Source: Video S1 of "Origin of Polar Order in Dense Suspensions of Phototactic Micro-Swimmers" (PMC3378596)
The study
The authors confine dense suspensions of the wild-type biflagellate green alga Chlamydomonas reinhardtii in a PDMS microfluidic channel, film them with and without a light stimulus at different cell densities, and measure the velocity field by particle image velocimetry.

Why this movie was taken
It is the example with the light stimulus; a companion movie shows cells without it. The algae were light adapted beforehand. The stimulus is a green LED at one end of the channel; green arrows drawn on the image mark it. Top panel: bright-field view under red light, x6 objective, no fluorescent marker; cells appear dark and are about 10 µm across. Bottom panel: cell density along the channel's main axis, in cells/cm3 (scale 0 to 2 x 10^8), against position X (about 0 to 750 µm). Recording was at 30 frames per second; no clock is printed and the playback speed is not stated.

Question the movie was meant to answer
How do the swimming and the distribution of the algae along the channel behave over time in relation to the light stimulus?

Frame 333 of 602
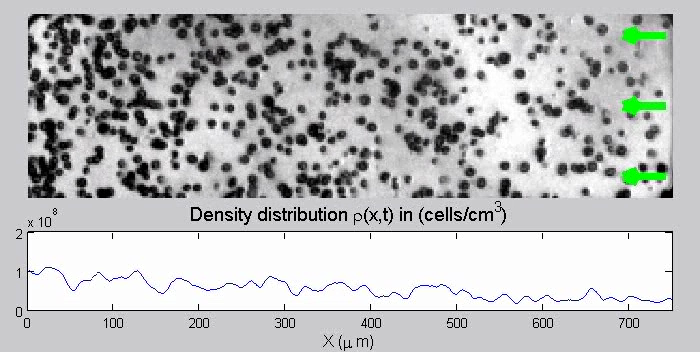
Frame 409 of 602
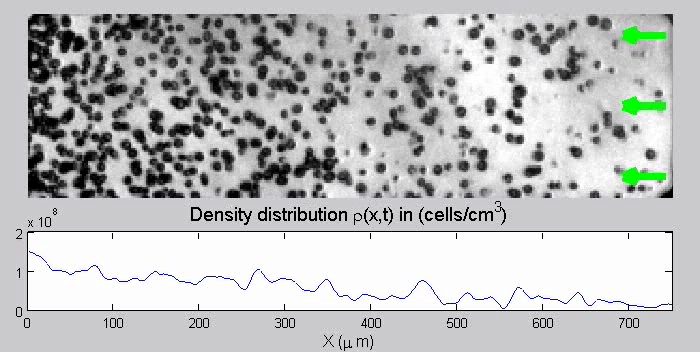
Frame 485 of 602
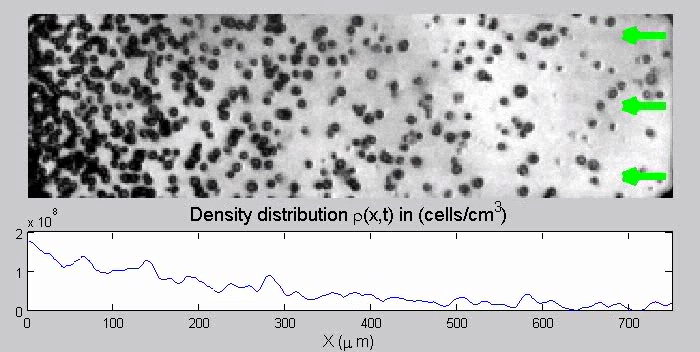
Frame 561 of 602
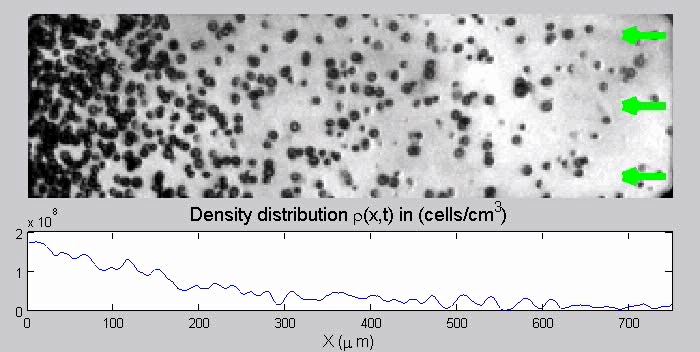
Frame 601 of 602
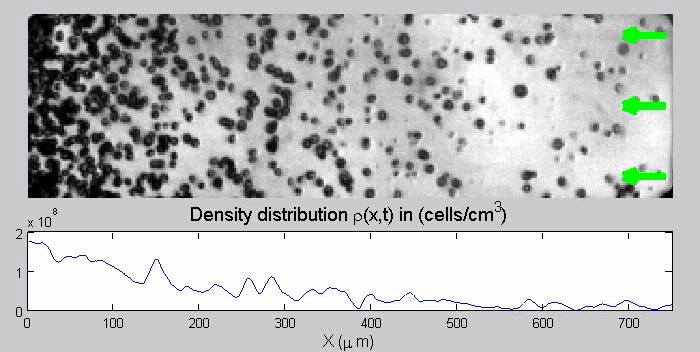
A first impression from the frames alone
Swimmers lose their shared heading while the stimulus is still marked on. Seen: about 80% of followed swimmers headed away from the LED at the peak and most still did until about frame 555. In roughly the last second only about a third do and a fifth head toward it, although they still swim at about 65-85 µm/s (if playback is real time) and the arrows remain. Motility persists and directed steering fades. Inference: the cells may acclimate, the remaining swimmers may be a poorly steered subset, cells may be scattering back out of the crowd, or the LED may have dimmed unmarked. Acclimation over ten to tens of seconds is reported elsewhere (PMC5471259). If it occurs here, it would limit how tightly light can pack a suspension.

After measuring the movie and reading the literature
Algae stop heading together once the crowd has moved
In one movie, after most algae have crossed the chamber away from a lamp, the tracked swimmers outside the crowd gradually stop sharing one direction; this probably reflects the end of the migration, but a real weakening of their steering was not ruled out.

The cause could not be tested: no LED log, second pulse, lit replicate or peak-to-end tracks exist. What follows rests on one lit movie.

When the lamp comes on, algae packed at its end swim away together. At the peak (frames 141-160), 82% of 136 motile track segments between 200 and 680 um head away and 3% toward it. In frames 561-580 the figures are 30% and 26% of 97, and motile speed is kept. Cross-correlation without tracking agrees. The endpoint is real. However, the motile share also falls, from 0.94 to about 0.6, a change the first reader missed.

The timing differs from the description. Heading falls steadily, from 0.57 (420 tracks) to 0.37 by frames 401-440, 0.24 at 511-554 and 0.04 (112 tracks) at the end. The last points fall below the earlier trend, but within error. Loss tends to come first far from the crowd: in frames 569-592 order is 0.02 there and 0.31 beside it (59 and 40 tracks). A second measure near the crowd did drop, and the unlit movie has an offset of about 0.15.

The best-supported account, about 55%, is that migration is ending. The crowd's centre settles near 220 um and its packed layer holds. In a closed chamber at rest, as many cells return as arrive, however well each steers. A crowd at the opposite end before the arrows also lacked shared heading, though its lighting is unknown. Hand-set simulations with 12-25% poor steerers give similar final headings.

Several measurements count against it. The chamber has side arms, total dark area falls and the centre still drifts. Late tracked velocity and image flux disagree at two positions. The models lose order too early at the lamp side, and too few toward-heading cells are seen at the peak for a fixed poor-steering subset.

Fading steering remains possible (about 28%). Turning falls from 1.26 to 0.32 per second, less smoothly with a longer lag, and selection of poor steerers would lower it too. A 15 s fade fits the final profile about as well. An unmarked lamp change is also possible (about 12%): arrows appear after cells begin responding. It would not explain the earlier decline. Low density alone does not explain it.

The paper plots accumulation levelling off (Fig 3C), restricts analysis to mid-transit, and shows order by density, not time (Figs 4, 5). PMC5471259 already describes balanced accumulation and acclimation. What is left is a time course from one movie.

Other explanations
1. Per-cell steering fades (acclimation), alone or in part: about 28%. For: turning estimate 1.26+-0.17 per s (frames 221-300, 371 tracks), 0.55+-0.17 (381-460, 223), 0.32+-0.16 (531-602, 169); unlit control 0.24+-0.06. Constant steering alone predicts no fall. Against: with a 4-step lag the fall is not monotonic (0.83+-0.21 at 461-530); the estimator also falls when poor steerers remain and is biased by regression to the mean. A 15 s fade to zero gives an end profile of .46/.25/.22/.06/.01 (observed .49/.21/.19/.08/.03), as good as the non-responder models, with P 0.03 and -0.04. Fades of 8 s or less give 0.30 in the first 100 um against 0.49, so are disfavoured within these hand-set models. The published 32 s fade to 46% gives P 0.26 and 0.18.

2. LED dimmed or off near frame 555: about 12%. A simulated switch-off gives P 0.04 and 0.10, toward 0.32. Both last points lie below the earlier trend. Arrows are no exact log: heading bias appears by frames 67-73, arrows at 81, about 0.3-0.5 s if 30 fps. Against: most decline precedes 555, and at 60-200 um there is no change across 555 (0.02 [-0.17,0.21]). Simulated relaxation over 1.5 s is too small to test; brightness shows no step even at onset.

3. Low density, as the paper's threshold predicts: about 3% as sole cause. At about 24 detections per 100 um, P=0.50 early (100-250 um, frames 141-160) but 0.01 and -0.06 late (430-680 um, frames 561-600). Different zones and different surviving cells, so not a perfect match.

4. Tracking error, drift or frame jumps: about 2%. Two methods agree; 47 frame-difference jumps occur throughout and alter apparent speed, not direction. Only isolated cells are tracked, which can bias headings near the crowd.

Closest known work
Nearest opened: PMC5471259 (Arrieta 2017; passages read). Same: Chlamydomonas under steady light accumulates to a steady state described by drift against diffusion, with net sensitivity attributed to a balance of inward swimming, outward swimming and dwell time; sensitivity acclimates (32 s, to 46%). Differs: positive accumulation round a fibre source, dilute cells, slower change; its single cells switch sign after 11 s. Left as new: only the measured time course and spatial order of heading loss at the end of one negative-phototaxis transit in a dense suspension.

PMC3378596 (source; opened): accumulation and density-dependent order, no time course of order.

PMC7619487 (passages read): headings of negatively phototactic cells, fast reorientation, and subpopulations under two beams; not the end of a transit.

PMC4745075 (one passage read): selects cells by speed of phototaxis; no heading time course in that passage.

PMC7616094 (not opened; search result only): adaptive photoresponse and steering.

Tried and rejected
Abrupt loss at frame 555: no clear break, though both late points fall below the line. Low density as sole cause: similar density, opposite order. Fast fade (8 s or less): simulated crowd too spread. Flux test: agreement is partial; late values disagree at 200 and 500 um, and early values fail because the packed layer saturates. Back-spreading as a test of LED-off: no power in 1.5 s. Brightness as LED monitor: no step at onset. Turning estimate as proof of fading: cannot separate it from selection of poor steerers. The packed layer could not be tracked.

